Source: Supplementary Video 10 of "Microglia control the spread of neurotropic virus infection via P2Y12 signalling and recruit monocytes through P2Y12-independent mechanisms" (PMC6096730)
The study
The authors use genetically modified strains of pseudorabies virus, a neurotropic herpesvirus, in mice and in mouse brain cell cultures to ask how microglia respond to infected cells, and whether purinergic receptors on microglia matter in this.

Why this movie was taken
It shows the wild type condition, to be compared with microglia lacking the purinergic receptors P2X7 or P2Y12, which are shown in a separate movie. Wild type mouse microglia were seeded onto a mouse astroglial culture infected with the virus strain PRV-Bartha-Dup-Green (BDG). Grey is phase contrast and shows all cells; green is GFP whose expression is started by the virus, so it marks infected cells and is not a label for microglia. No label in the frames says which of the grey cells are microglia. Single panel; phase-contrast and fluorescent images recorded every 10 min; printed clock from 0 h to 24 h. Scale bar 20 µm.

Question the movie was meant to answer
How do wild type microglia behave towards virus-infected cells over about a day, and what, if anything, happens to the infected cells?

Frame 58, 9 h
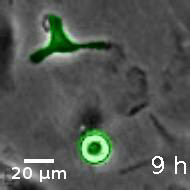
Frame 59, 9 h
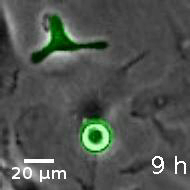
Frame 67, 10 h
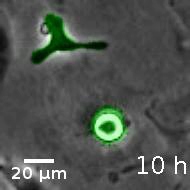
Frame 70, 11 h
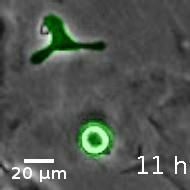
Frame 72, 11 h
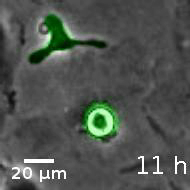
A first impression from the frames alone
An infected cell that still holds its GFP is pulled in and tugged for about five hours before it ruptures. Seen: the sphere only jitters for hours, then jumps about 13 µm in one 10-minute step to lie against the dark body. It is then moved repeatedly by 5-14 µm per step, often reversing, while the other infected cell stays in place, so stage drift is excluded. GFP and the round outline persist throughout. Known: phagocytes can pull on targets by actin flow, and phagocytosis is usually described as clearing dying cells or debris. Inference: a very thin lamella grips an infected cell whose membrane is still intact and pulls it in a stop-start way. Alternatives are fluid motion acting on a loosely attached cell, or release of a last adhesion.

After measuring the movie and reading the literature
Infected cells snatched hours before they burst
In all three captures seen, a rounded virus-infected cell was snatched toward a flat microglia-like cell within 10-30 minutes and held beside it still full of green protein, and in the two followed to the end the green vanished suddenly, 4.5 and about 9 hours later.

What cannot be tested comes first. No label marks the microglia, no dye reports a sealed or living target, there is no depth, and frames are ten minutes apart. Who pulls, whether the target is inside, and whether it is alive are inferences.

What is seen is clear. A rounded, strongly green infected cell stays about 30 µm from the dark centre of a thin flat cell for some seven hours, moving about 1 µm per frame. It then moves 13.3 and 7.7 µm in two frames to lie against that centre. For the next 4.5 h it moves a median of 5.2 µm per frame, mostly back and forth, while the other infected cell moves at most 1.4 µm. The first reader's numbers hold.

The same kind of capture occurs in 3 of 3 cases found. The second infected cell rounds up and is taken in steps of 9.2, 5.9 and 7.6 µm. In the P2X7-deficient movie a lamella reaches a still, round cell, which then travels 27 and 12 µm in two frames. The lamella is visible at the target in only that one case. The P2Y12-deficient panel shows no capture, but its target is not rounded, so it is a weak negative.

Tugging is less secure, and so is its simplest rival. The sphere stays beside the dark body and their vertical steps correlate at 0.80, above a masking null. That suggests it rides with its captor. However, taking out the body's motion removes only 43% of the mean squared step, and in the P2X7-deficient movie no coupling was found in the frames where the body is clear. Carrying, rolling round the nucleus and repeated pulling remain open.

In the two captures followed to the end, GFP stays for 4.5 and 8.7 h and then goes within 20 and 10 minutes, with collapse of the phase-bright shell in the main movie. A sealed membrane until then is a fair inference. The signal is saturated, so its rise does not prove life. The paper reports that whole infected astrocyte cultures keep their viability at 24 h, which does not test this cell.

The paper calls these cells phagocytosed and counts such events, but its stills jump from 6 to 14 h. Microglia elsewhere carry phagosomes about 20 µm to the cell body, and macrophages engulf living cells that die soon after. What is left as new is the long holding time of infected glia, in two cases. The event is real and of a known kind.

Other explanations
1. Repeated tugging of a target still outside (about 30%). For: 57% of the mean squared step remains after dark-body motion is taken out, and no coupling in P2RX7-/- frames 44-64. Against: the sphere stays beside the body and no taut link is seen. Not excluded; needs labelled membrane and faster frames.
2. Last adhesion released plus fluid motion (about 8%). For: rounded by frame 13, and it jumped 5-8 µm while rounding. Against: 7 h nearly still, then toward the dark body in 3 of 3 captures, and stays. The jitter control is weak: one free ~8 µm body, 0.3-0.5 µm per step.
3. Drift, splicing (<1%). Excluded.
4. The infected cell moves or invades by itself, as in entosis (about 5%). Against: the lamella reaches out to it in P2RX7-/-.
5. The dark body is not a microglial cell (about 5%). Only the legend names it.
GFP loss by lysis is favoured (the phase-bright shell goes too); quenching by acid is not excluded.

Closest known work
Nearest: PMC9674339 (opened at passages): zebrafish microglia form phagosomes at the tips of ~20 µm branches and carry them to the cell body; same pull-in and distance; differs in apoptotic neurons, branched cells, live brain. PMC5617392 (opened at passages): macrophages engulf lymphoblasts alive (over 90% with mitochondrial potential), which lose potential about 30 min later; same order of engulfing then dying; differs in antibody trigger, cell types and delay. PMC13117700 (opened at passages): macrophage extension and backtracking on opsonized needles. Not opened, abstract openings only: PMC4336556, PMC3481398 (microglia phagocytose viable neurons), PMC4553390, entosis papers. Left as new: the holding of virus-infected glia with GFP for 4.5 and 8.7 h between snatch and sudden loss, n = 2.

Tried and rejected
Drift and repeated frames: excluded. Mask bias: 60-draw null; y coupling survives, x marginal. 'Mostly riding with the body': weakened, because shared motion removes only 43% of the mean squared step and the coupling is absent in P2RX7-/- frames 44-64. Rising GFP as proof of life: rejected, saturation and widening disc. First P2RX7 tracker locked on the panel border, replaced. Bead control: one object. Ruffle correlation not attempted: 10 min frames are too slow. Searches found no closer case.

